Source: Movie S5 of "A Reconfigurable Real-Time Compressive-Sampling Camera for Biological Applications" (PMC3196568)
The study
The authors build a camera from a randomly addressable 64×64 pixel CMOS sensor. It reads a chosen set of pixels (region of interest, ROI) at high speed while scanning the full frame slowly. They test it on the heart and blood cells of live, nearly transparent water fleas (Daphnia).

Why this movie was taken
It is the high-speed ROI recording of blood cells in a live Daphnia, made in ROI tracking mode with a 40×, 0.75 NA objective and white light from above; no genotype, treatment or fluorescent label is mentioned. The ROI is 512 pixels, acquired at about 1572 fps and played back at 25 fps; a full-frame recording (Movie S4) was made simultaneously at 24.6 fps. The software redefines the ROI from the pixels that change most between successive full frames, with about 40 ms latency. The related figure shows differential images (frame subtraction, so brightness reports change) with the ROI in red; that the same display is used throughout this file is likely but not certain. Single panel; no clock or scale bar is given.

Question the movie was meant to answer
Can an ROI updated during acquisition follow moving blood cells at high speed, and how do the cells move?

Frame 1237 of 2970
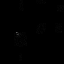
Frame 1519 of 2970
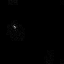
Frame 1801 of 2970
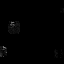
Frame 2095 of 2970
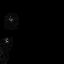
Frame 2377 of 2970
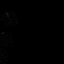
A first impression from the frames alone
The pulse keeps an even period, but the distance the cell travels per pulse dips and recovers. Frames show: the leader's bright phases recur about every 345 frames (about 0.22 s at 1572 fps), as closely as the 50-frame sheet spacing allows. Read at matched phase, its advance is roughly 8.5, 6.5, 5.6 and 8 sensor pixels per pulse (about 1 pixel uncertainty). The notes blamed part of the changing means on which phase each interval caught. Matched phase largely removes that, and a dip of about a third remains. Inference: rhythm and transport per stroke are partly separate. The cell may move into a slower lane and out again, change depth, or feel strokes of changing strength while the pacemaker stays regular.

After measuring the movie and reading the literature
Edge-lane blood cell's advance per heartbeat wanders
One water-flea blood cell, pushed along by an almost steady pulse, covered anywhere from about 5 to 9 micrometres per beat, with shorter steps when it had shifted slightly outward in its stream; whether that shift caused the short steps is untested.

What is not settled comes first: one cell, about seven beats, one animal. No other cell took its lane, and heart, depth and walls were not recorded with it. The pattern is measured; its cause is not tested.

A water flea's heart moves blood cells in jerks through open channels. The first reader claimed that a cell kept an even pulse while its advance per pulse fell by a third and recovered. The measurement stands. The period is near 348 frames (0.22 s), and the steps at the named frames are 8.0, 6.4, 5.7 and 8.1 pixels. The simultaneous full-frame movie, free of the moving window, gives 8.1, 8.2, 6.5, 6.0 and 7.9. Other assumed periods and measured pulse onsets keep the dip. But earlier beats were short too (5.2 and 6.0 pixels), so the cell wandered slow, fast, slow, fast.

The best clue is sideways position. The path swings by about 1.3 pixels, and both movies show the same swing. Outward shifts go with short steps: r is about -0.8 in S5, including unclipped points only, and in S4 over the same beats. Over the whole S4 crossing it weakens to between -0.35 and -0.64. These are about two swings of one cell.

The cell is also the outermost of 20 tracked crossings and has the lowest mean advance, 6.8 pixels per beat against 9.1-21.5 in the rest. That suggests a slow margin. However, a smooth gradient across the stream failed when all 19 measurable cells were used (r = -0.19, or 0.12 without this cell), and one cell further in was also rather slow (10.3). Place along the channel matters as well: 7 of the other 19 at least doubled their advance while crossing, and of two neighbours measurable where this cell slowed, one slowed and one did not.

Weakening strokes should slow cells together. The one follower sped up from 7.3 to 12.5 pixels per beat while the leader dipped. Relative to three cells on the same side path it stayed at 0.66-0.74, then rose to 0.85 as the leader recovered. A shared boost near the end is therefore possible, and the start of the dip has no control.

The source paper plots this kind of trajectory in Figure 17, with a shallower stretch it does not discuss. Later Daphnia work measured cell speed and heartbeat regularity. What is left as new is small: advance per beat of one cell, and its link with sideways position.

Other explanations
1. Strokes of changing strength with a regular pacemaker, about 15% as main cause. Against: compared with 3 cells that took the same side path at other times, the follower's relative advance is 0.66-0.74 while the leader is at 5.8-6.8 px; brightness does not follow advance consistently. For: that ratio climbs to 0.77 and 0.85 as the leader recovers to 7.0-7.3, so a shared boost at the end is not excluded; the follower (1 cell, about 3 beats) arrives after the dip has begun, so the onset has no same-beat control. 2. Fixed narrowing or widening along the path, with no effect of sideways drift, about 20%. The two are entangled because the leader crossed once. For: advance depends on place in other cells: 16 of 19 others change at least 1.4-fold while crossing, 7 of 19 at least twofold, but one (cell 6) by only 1.06-fold. Of 2 neighbours that can be measured at both y 32 and y 22, 1 slows (16.5 to 14.4) and 1 does not (18.6 to 19.1). 3. Depth change or other: untested. 4. Period variation: about 4% scatter cannot make a dip of about 30%. 5. Phase sampling, ROI clipping or tracking error: rejected by S4. 6. Limb or body movement: not recorded.

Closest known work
Nearest opened: PMC3196568 (source), same cell plotted in Fig. 17; left as new is only the advance per beat and its relation to sideways position. PMC7552287 (passages read): tracks single hemocytes in Daphnia and Moina at 200 fps and reports maximal, mean and minimal velocity, stroke volume and heartbeat regularity; in the passages read, no advance per beat of one cell and no comparison between lanes. PMC2944847 (passages read): tracer particles in the mosquito hemocoel move faster when the abdomen contracts (269 against 392 um/s laterally); similar idea that the heart alone does not set local transport, but another animal and cause. PMC9265036 and PMC2672055 were seen only in search listings. That speed depends on cross-stream position in laminar flow is textbook knowledge, not checked in a paper here. I made 9 searches of open papers and found none on per-beat advance of single Daphnia cells.

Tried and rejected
Sampling phase as cause: dip survives other phases. Wrong or varying period: rejected. ROI clipping or bright-pixel errors: rejected by S4 for both advance and sideways swing. A shared slow-down in the follower: not found. A smooth across-stream speed gradient from all cells: tested, not found without the leader (r = 0.12); my earlier fit used a chosen subset. The statement in my first draft that every other cell changes its advance, commonly doubling, was too strong: 7 of 19 at least double and one hardly changes. Pulse brightness as stroke strength: does not track advance consistently and is affected by ROI noise and focus. S3 heart rhythm: autocorrelation peaks near 142 and 286 frames; with two differential peaks per beat this is about 0.18 s per beat, but it was not simultaneous, so it is not a control for this cell.

